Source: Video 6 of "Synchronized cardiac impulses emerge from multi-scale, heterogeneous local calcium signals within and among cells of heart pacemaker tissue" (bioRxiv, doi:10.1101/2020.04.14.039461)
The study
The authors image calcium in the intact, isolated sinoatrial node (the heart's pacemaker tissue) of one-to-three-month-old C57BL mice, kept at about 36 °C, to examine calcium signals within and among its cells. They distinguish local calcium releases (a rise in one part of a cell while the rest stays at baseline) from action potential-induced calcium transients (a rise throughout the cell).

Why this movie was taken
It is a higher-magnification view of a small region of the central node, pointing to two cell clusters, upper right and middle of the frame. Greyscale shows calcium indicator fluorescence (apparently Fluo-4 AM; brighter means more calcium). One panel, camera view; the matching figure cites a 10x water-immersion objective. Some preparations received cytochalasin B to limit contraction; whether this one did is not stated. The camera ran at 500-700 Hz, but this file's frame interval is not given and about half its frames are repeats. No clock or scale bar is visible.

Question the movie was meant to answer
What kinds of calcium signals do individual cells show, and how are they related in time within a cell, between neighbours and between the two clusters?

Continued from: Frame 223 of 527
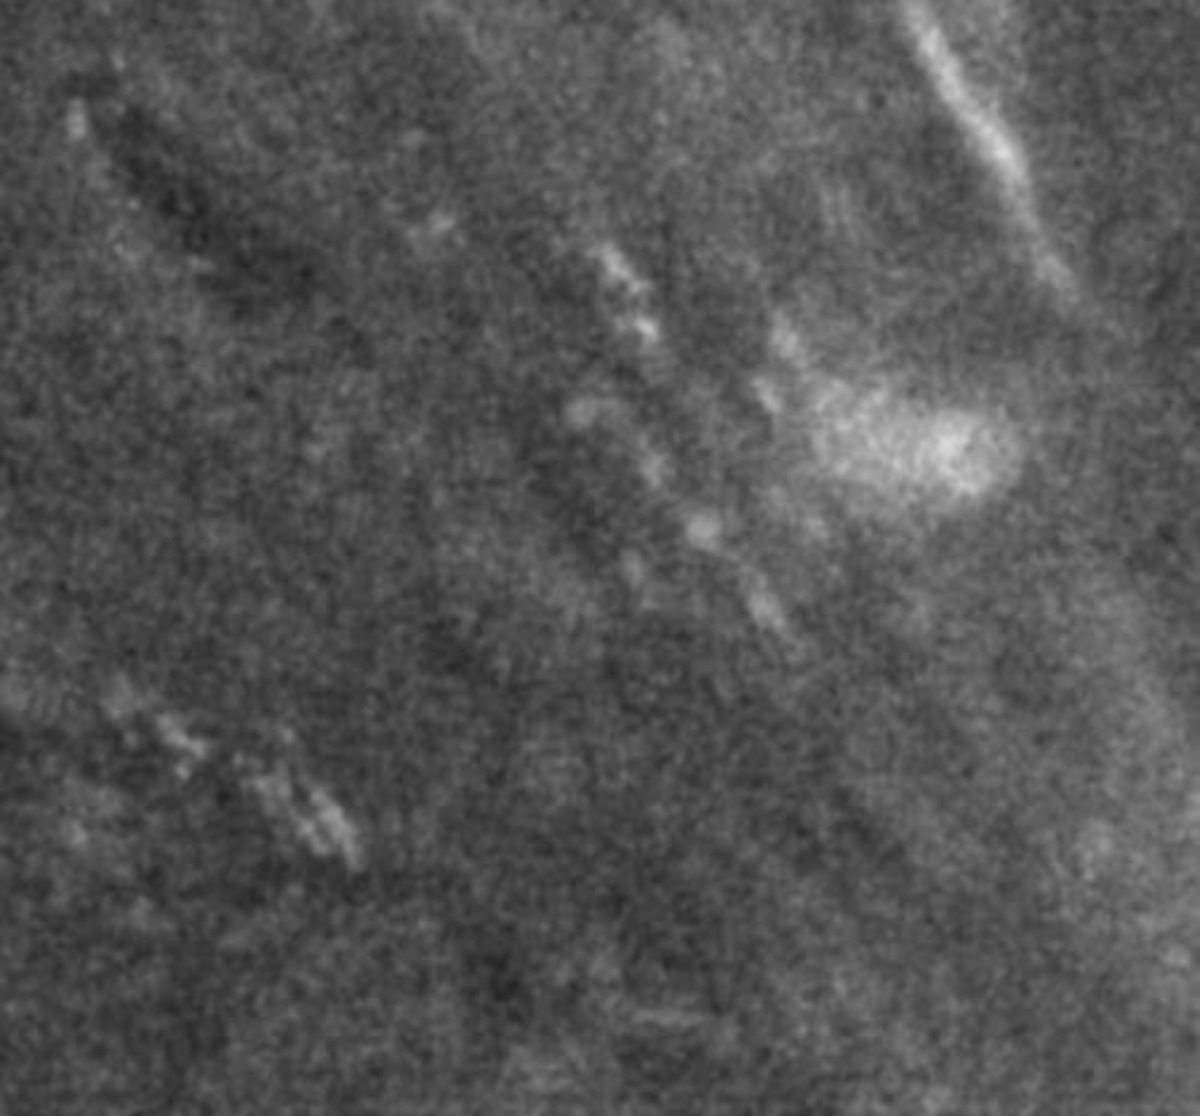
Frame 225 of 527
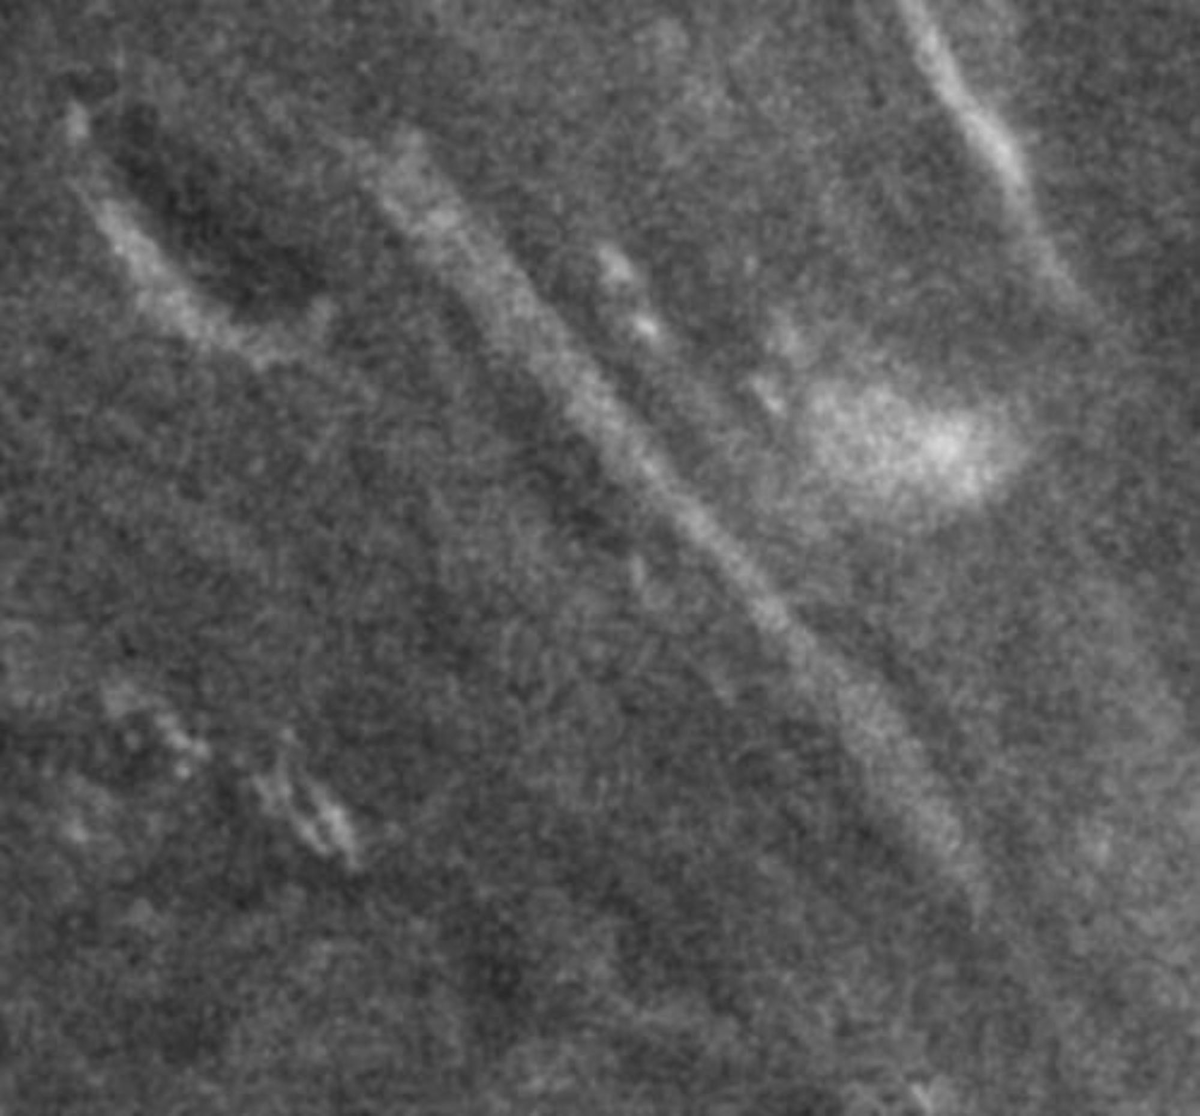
The central strand goes from scattered local releases to an action potential-induced transient. The release sites are overtaken by a glow that rises first in the middle, where they clustered, and within about a frame along the rest of the strand; the narrow lower continuation comes last. The earlier fronts needed some 30 frames to cover a small part of that length, so electrical excitation, with L-type entry triggering release all along the strand, is far more likely than a calcium wave passing between cells.

The curved cell rises at the same step and also fills, with only one faint spot beforehand. That strengthens the case for coupling or a common drive, and shows that extensive visible local release need not precede every cell's transient. The sequence fits local releases, in the strand and in the cells flanking it, helping the group reach threshold, but does not prove it.

The central strand has now fired after two transients beyond the patch, completing another two-to-one cycle. The two bright spots beside the strand are static features, although the dim cell along their line brightens before the strand fires.

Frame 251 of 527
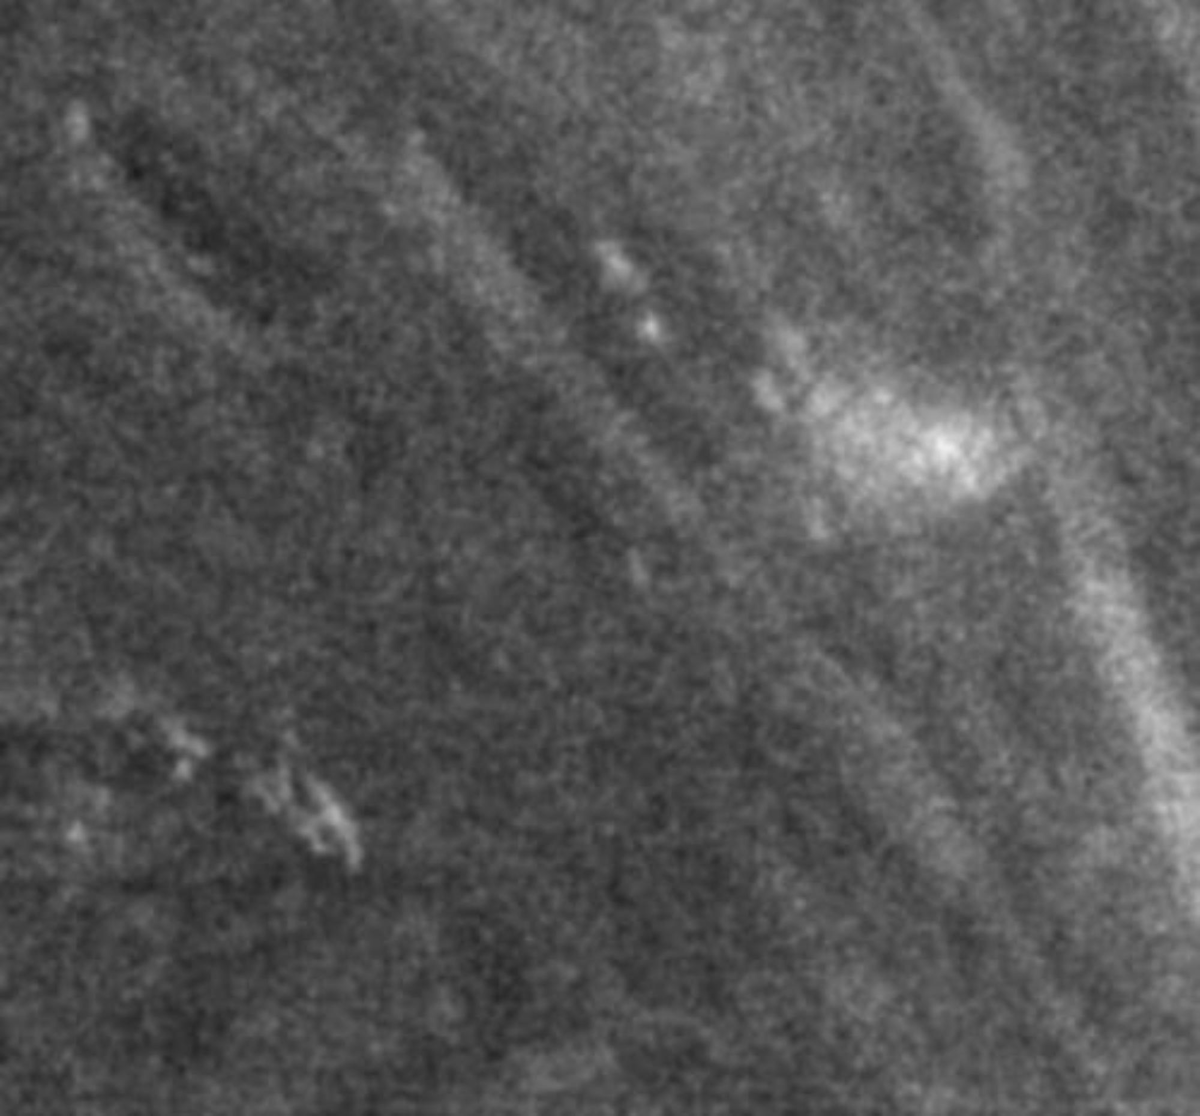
The central strand completes its action potential-induced transient and recovers, while the strand beyond the patch begins another. Central calcium peaks soon after the last view, and the narrow lower continuation becomes clearly bright. Its slight lag could reflect conduction to another linked cell or a slower calcium rise there. Several fainter strands across the central area brightened in step, so this group includes more cells than the two bright ones. The central and curved cells then decline together, consistent with SERCA and exchanger clearance, with the upper central part again outlasting the middle.

As they fall, the strand beyond the patch lights along its visible length, and the far upper-edge strand rises with it. This comes about 13 frames after the central firing, against 9 and then 11 or 12 before, so the delay is lengthening rather than fixed. The thin upper-right cell only fades; so far it has fired once for about every two transients in the nearby strand, but at changing phases, suggesting differing excitability or conduction between neighbours. If the two-to-one relation holds, that strand should fire once more before the central strand does.

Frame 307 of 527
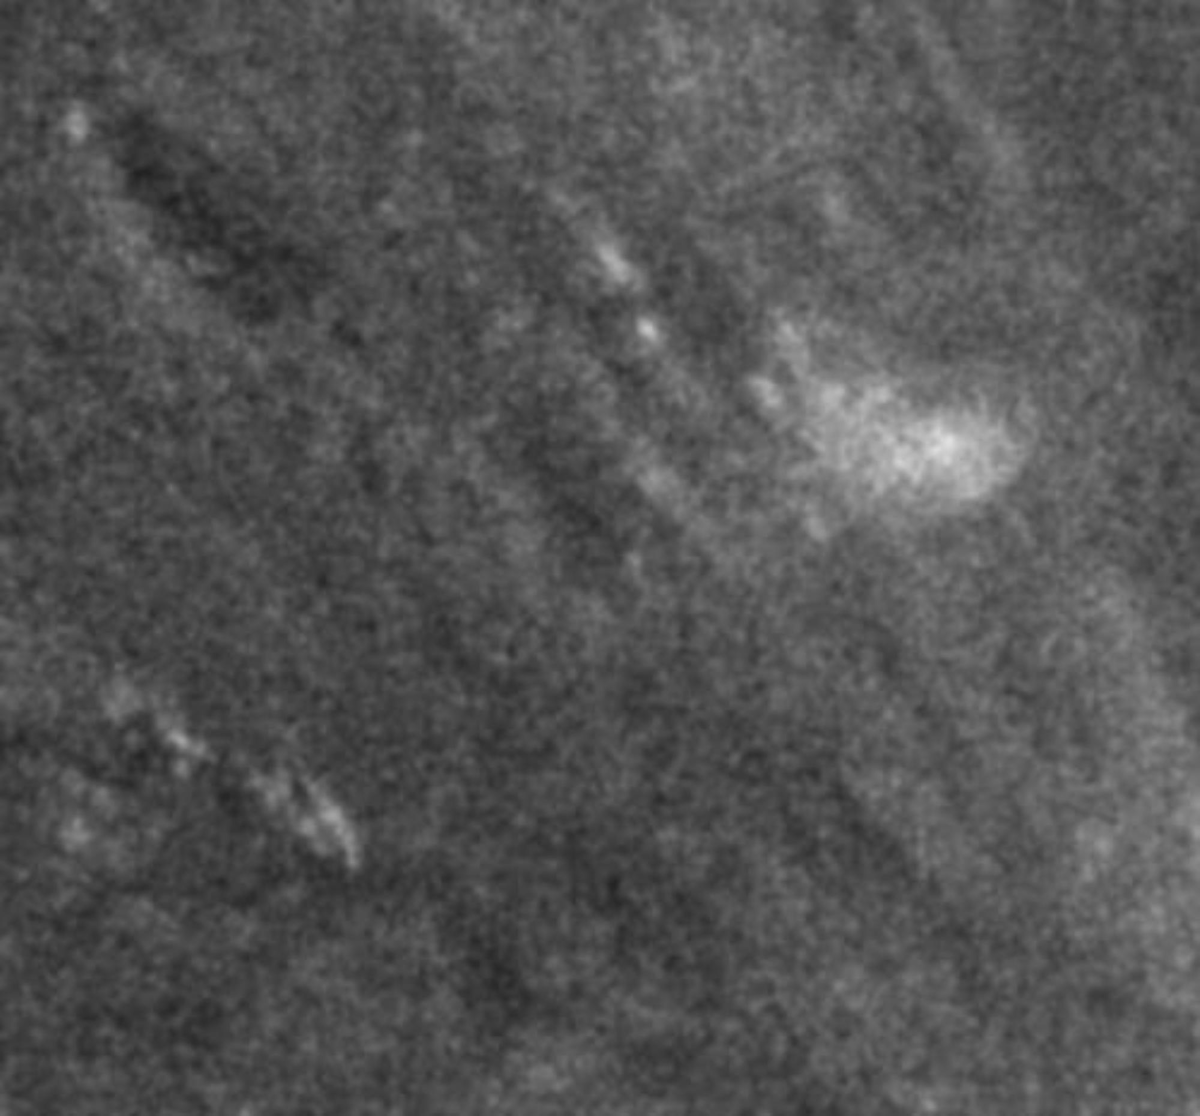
The central group has returned to local calcium release while the strand beyond the patch keeps pacing. Patches appear from about frame 280 to 290 in dim cells flanking the central strand and from about 294 in the strand's middle, and they widen for more than 10 frames before the strand or the curved cell begins to fill. They are therefore probably diastolic releases, starting later than in earlier cycles. The faint streak along the line of the static spots is one of these flanking cells.

The strand beyond the patch recovers, rests, fires abruptly along its length with the far upper-edge strand, then nearly recovers again. This is its predicted second transient since the central strand fired.

The thin upper-right cell gives only a small transient near 261, about a third of its usual height, while the broader cell beside it rises more fully. It comes only 57 frames after that pair's last firing, much sooner than before, so stores or channels may not have recovered; partial block between the two cells is another possibility. Its changing interval suggests a loosely coupled rhythm or variable conduction.

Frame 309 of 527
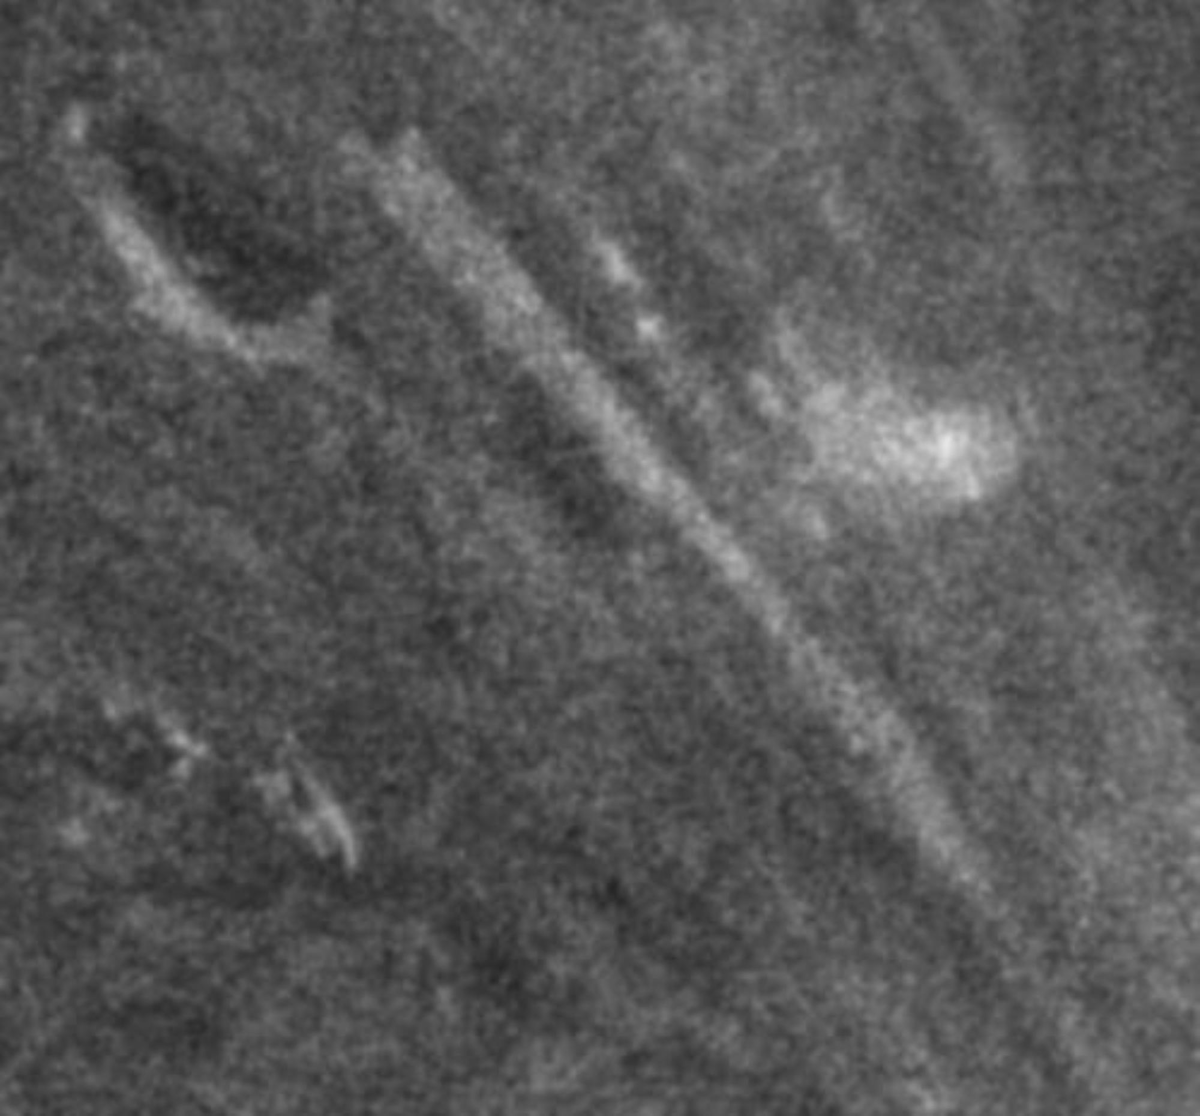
The central strand and curved cell fire together again, and an action potential-induced transient overtakes the patchy release that had been spreading in the strand and its flanking cells. The strand's middle, where the patches were brightest, leads by about one frame; the upper and lower stretches follow, while the narrow lower continuation is only faintly lit. Such rapid filling favours electrical excitation, with L-type calcium entry triggering release along the strand, over a slow calcium wave. The curved cell rises just as early along its whole length, so the central strand is not clearly driving it; coupling or a shared input remains possible.

The brightest release site differs from the lower-middle focus of earlier cycles, which suits sites that fire partly by chance. Isolated pacemaker cells likewise release calcium as wavelets that spread by calcium-induced calcium release among ryanodine receptor clusters and drive exchanger current (PMC11592670).

The central firings recur about every 83 to 84 frames, and the strand beyond the patch again fired twice in between. That makes the ratio close to two, but a close ratio alone does not show locking.

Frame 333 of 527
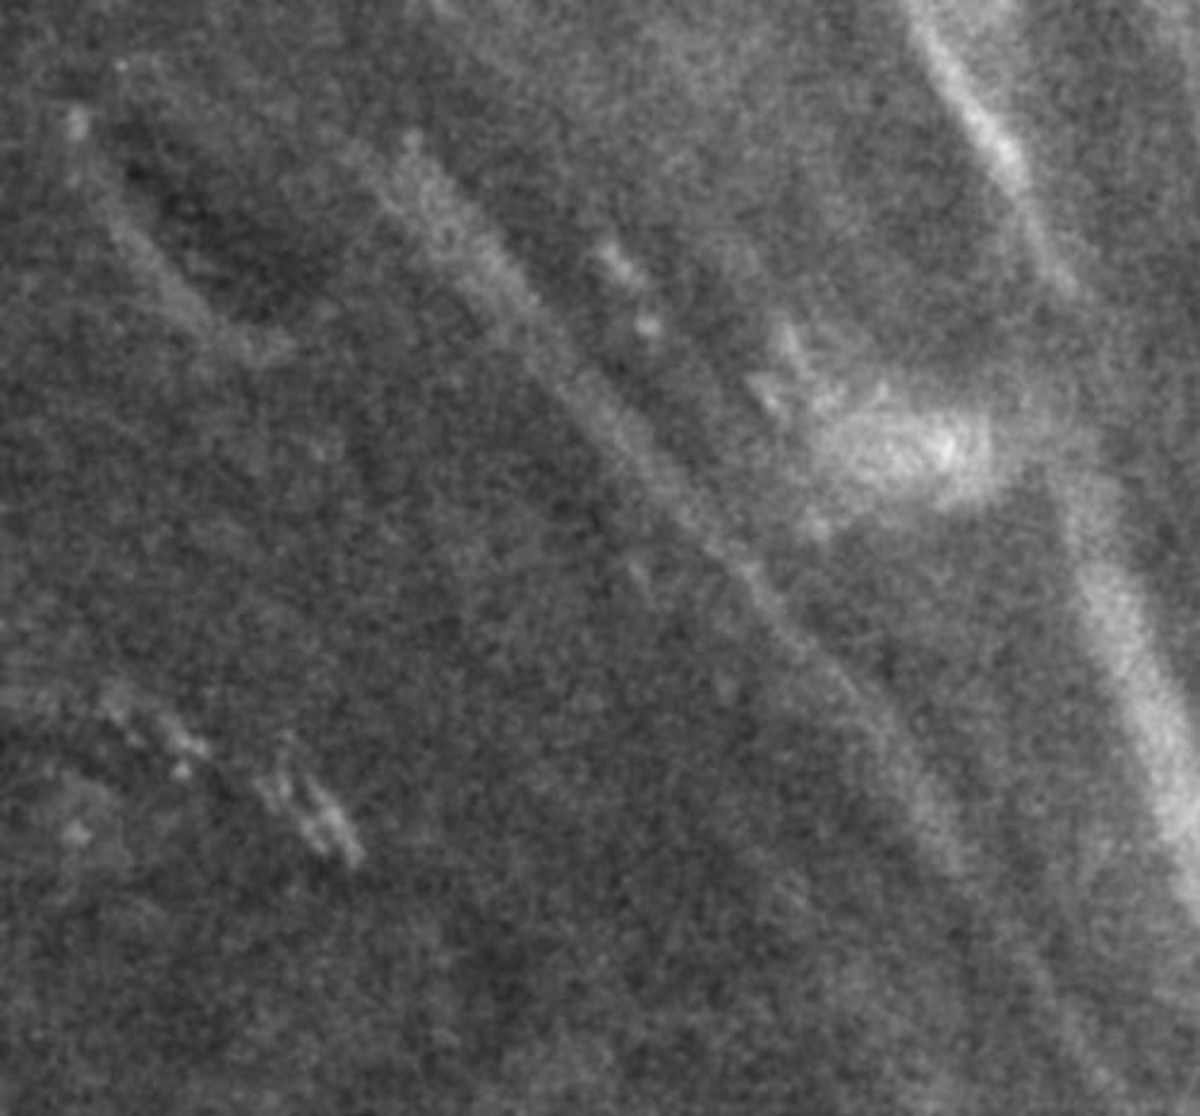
The central strand and curved cell complete another action potential-induced transient while the upper-right cluster starts its own. Central calcium soon reaches the narrow lower continuation, stays high briefly, then falls over a longer period, as expected for fast triggered release and slower clearance. The curved cell fades nearly to background, while the upper central stretch again holds calcium longest, so this difference in load or clearance is reproducible.

As they decline, the strand beyond the patch fires, now almost 16 frames after the central firing, where it began at about 9. A steadily lengthening delay argues against a fixed conduction path from the central group. The strand's end beside the patch is dimmer but rises as early as the rest, or slightly earlier, so excitation may enter from that side. If the two-to-one relation holds, it should fire once more before the central strand does.

The thin upper-right cell now follows within a few frames, after the broader cell beside its top. Its small transient last time fell in that strand's rest, so it probably keeps a loosely coupled rhythm, though a shared input outside the view remains possible.

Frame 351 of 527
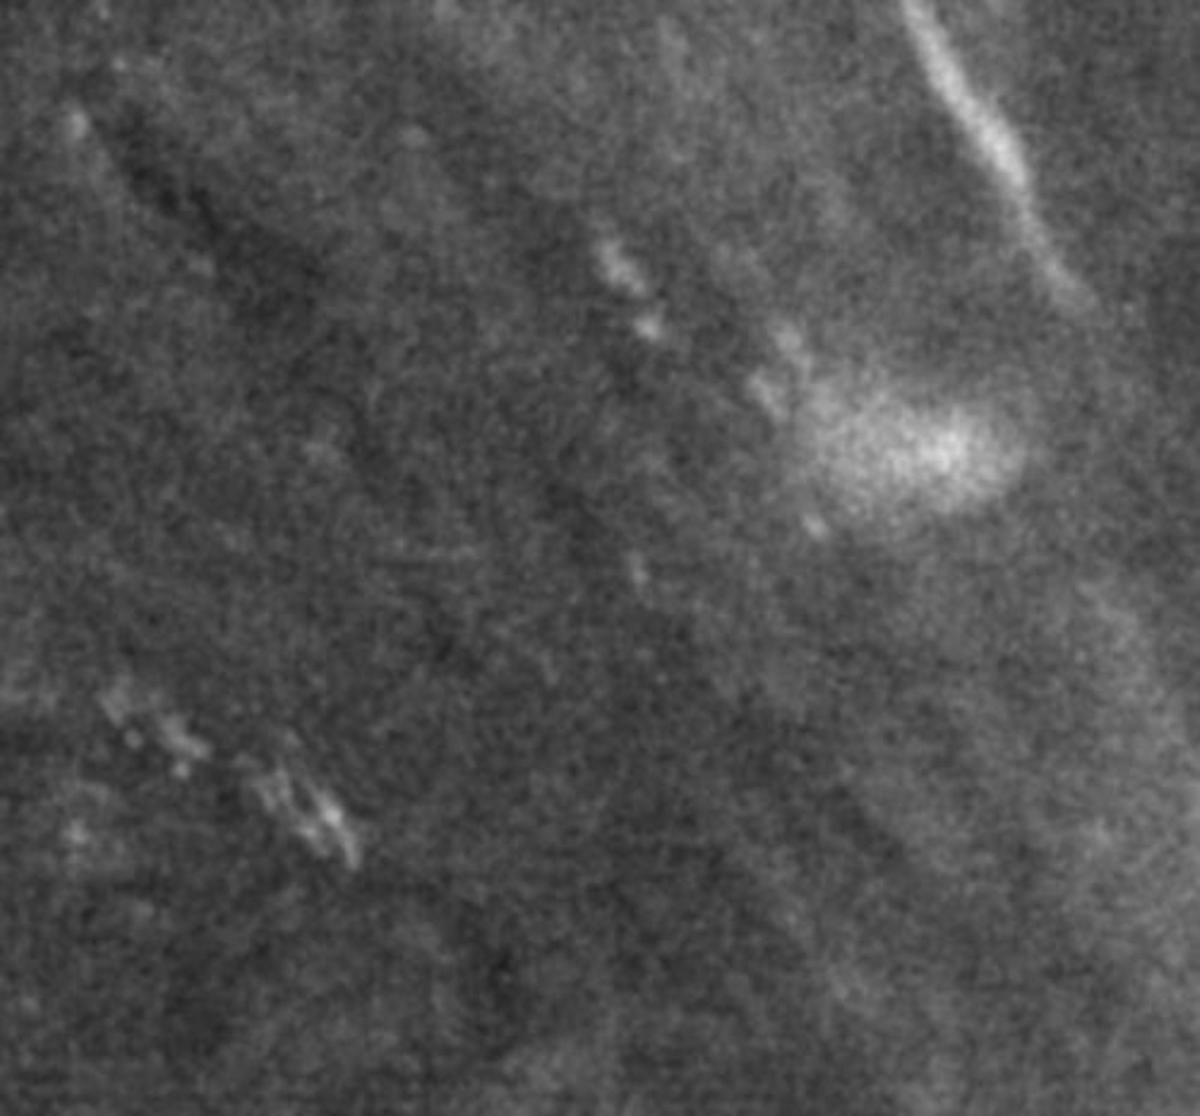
The central cells and the strand beyond the patch return to diastole, while the thin upper-right cell holds its calcium high. The central strand loses its remaining glow first, and the curved cell is already near background. The strand beyond the patch then declines gradually: its end beside the patch dims first and its middle lingers as a haze, the same order as in its earlier recovery. This reproducible gradient probably reflects regional differences in calcium load or clearance by SERCA and the exchanger, although depth could contribute.

The thin cell began its transient only a few frames after that strand yet stays bright along its length, with no dip to suggest a second firing. It did much the same in an earlier cycle, so its transient is probably intrinsically longer, through slower clearance or a longer action potential; near-saturated indicator could also flatten its decay. The quiet window I described as shared by all groups therefore does not recur every cycle. No local release is evident, and the predicted extra firing has not yet come.

